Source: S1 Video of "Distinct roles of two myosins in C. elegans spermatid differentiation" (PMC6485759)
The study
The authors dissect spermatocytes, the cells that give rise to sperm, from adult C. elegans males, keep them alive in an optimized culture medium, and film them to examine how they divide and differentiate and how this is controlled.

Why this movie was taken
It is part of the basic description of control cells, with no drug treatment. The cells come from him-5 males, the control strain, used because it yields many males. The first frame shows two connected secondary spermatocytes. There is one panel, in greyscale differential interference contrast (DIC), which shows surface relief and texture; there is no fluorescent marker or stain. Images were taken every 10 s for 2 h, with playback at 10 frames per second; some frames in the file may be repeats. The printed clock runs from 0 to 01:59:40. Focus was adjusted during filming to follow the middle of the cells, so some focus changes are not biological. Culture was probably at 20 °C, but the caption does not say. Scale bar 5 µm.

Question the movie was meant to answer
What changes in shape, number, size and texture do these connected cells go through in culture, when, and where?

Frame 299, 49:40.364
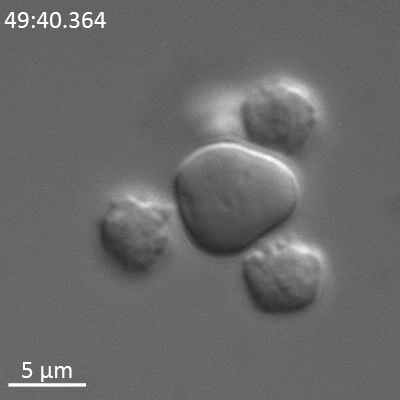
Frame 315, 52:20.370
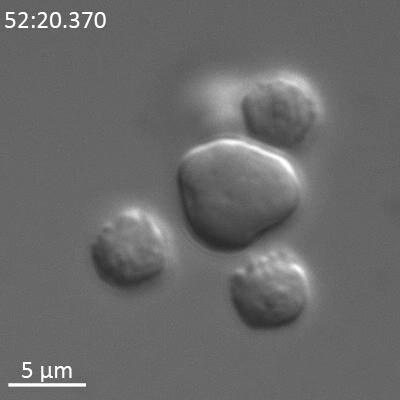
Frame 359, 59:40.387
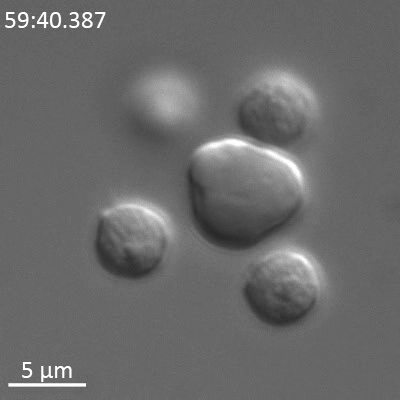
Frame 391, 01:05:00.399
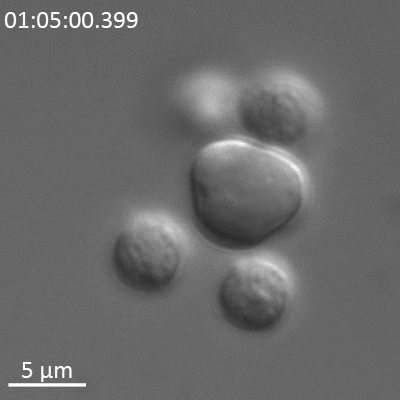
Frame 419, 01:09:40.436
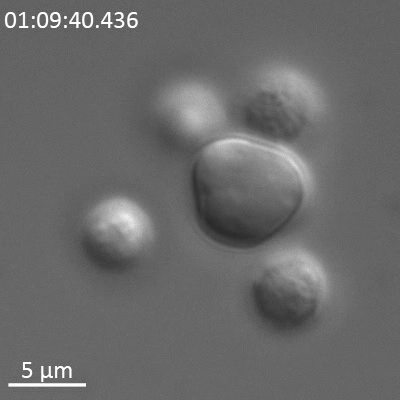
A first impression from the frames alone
Surface smoothing occurs in the two spermatids that came free, while the one that stays beside the residual body remains bumpy. The lateral and lower cells gain clear gaps from about 47–52 min and become smooth between about 54:40 and 58:00. The third never clearly separates and still has a cobbled surface at two hours, when it is well focused. The order, release and then smoothing within roughly 10 min, suggests that detachment, or closure of a last tether, permits cortical relaxation or membranous organelle rearrangement (inference). The reverse is also possible: a maturing surface may lose adhesion. Only three cells can be judged, and the third may be viewed at a different depth.

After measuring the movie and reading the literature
Sperm probably smooth together, released or not
In one film, two newly formed worm sperm cells lose a knobbly outline around the time they come free, but a third that stays beside the discarded cell remnant also looks smooth (by eye only) at that time, so the film does not show that release causes smoothing.

Spermatids of C. elegans bud from a shared residual body and later come free. The first reader saw two freed spermatids lose their bumps while a third, beside the residual body, stayed bumpy, and suggested that release permits smoothing. The test this needs, a measured outline of the third cell, could not be made: a halo and the bright residual-body rim defeated three automatic outlines, two of which showed no smoothing. What follows about that cell rests on the eye.

The first half of the observation holds in 2 of 2 freed cells. They are knobbly at about 40-53 min and round by 58 min. Roughness falls from 0.79 to 0.33 px in the lateral cell and from 1.45 to 0.22 px in the lower between 46-50 and 58-62 min, although the lower cell's early value is inflated by contour errors. Edges sharpen meanwhile, so blur is not the cause. Gaps open at 49-52 min while both cells are still knobbly.

The contrast with the third cell is not confirmed. After flattening the shading, its outline looks jagged at 39-44 min, straighter at 48-54 and smoothly oval at 56-62, when the freed cells smooth. The cobble at two hours is a later texture over the face of the cell, probably at another focal level, with a slightly angular outline. The freed lower cell also gains interior texture, from 4.2 to 8.3 units against 3.0 to 5.2 in the third. It lies close to the residual body again late and stays smooth.

Elsewhere, Fig 1C shows 4 of 4 spermatids knobbly at 40 min and rounder at 60, 2 of them touching the residual body, and 1 touching cell in S14 is round at 62.7 min. Against this, S1 Fig A has at least one bumpy touching cell at 60 min, in a culture begun one division earlier. The mutant films are not clean tests.

The paper does not discuss these textures in the passages found. Its 24 of 24 sealed control connections mean that a touching cell may already be sealed, so a link to sealing stays open. The nearest other paper opened says fibrous bodies disassemble after budding (PMC13645734); that they cause the knobs is untested inference. Smoothing probably does not require visible release (about 70%). With three judgeable cells in one film, the safe conclusion is that the claimed difference between free and retained cells is not established.

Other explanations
1. Sealing of the bridge, not visible detachment, times the smoothing. For: 24 of 24 control connections seal in the paper, so a touching cell can be sealed; compatible with all images. Against: no direct evidence; sealing time of these three cells unknown. About 15%; it partly overlaps the favoured view, since visible release would still not be required.
2. Visible release permits smoothing. For: 2 of 2 freed cells smooth within about 10 min of a gap; two automatic outlines of the third cell show no smoothing. Against: third cell smooth by eye in the same window; 2 touching cells rounder in Fig 1C; 1 in S14. About 15%.
3. A maturing surface loses adhesion, so smoothing causes release. Against: gaps open at 49-52 min while both cells are still knobbly. About 4%.
4. Focus change makes the freed cells look smooth. Against: edge sharpness rises as roughness falls. About 2%; for the third cell focus probably does affect its look.
5. The third cell is abnormal or dying. Not excluded without a marker; the lower cell also gains texture. About 5%.

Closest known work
PMC6485759 (opened; source): same cells and same release step; Fig 1C and S1 Fig A contain the texture passage in stills without discussion. Nearest other paper opened: PMC13645734 (passages), which states that after spermatids bud off the residual body the membrane around the fibrous bodies retracts and the fibrous bodies disassemble. Same stage; it gives no DIC surface time course or test of release in the passages read. PMC8299296 and PMC12364515 (titles and abstracts only): fibrous-body components, no live surface texture. What is left as new is only the approximate timing of a knobbly stage in one film, not a release effect.

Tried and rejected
Threshold segmentation failed on DIC. Gradient circle tracking drifted; a signed template replaced it but stayed offset and slipped on the lower cell in at least one frame (447). Three automatic outlines of the upper cell are unreliable, and two of them show no smoothing; a check crashed before its control cells, so it proves neither presence nor absence. The gap profile could not decide whether a bridge remains. spe-15 cells (retraction) and nmy-2 cells (no clear knobbly stage) are not usable tests.

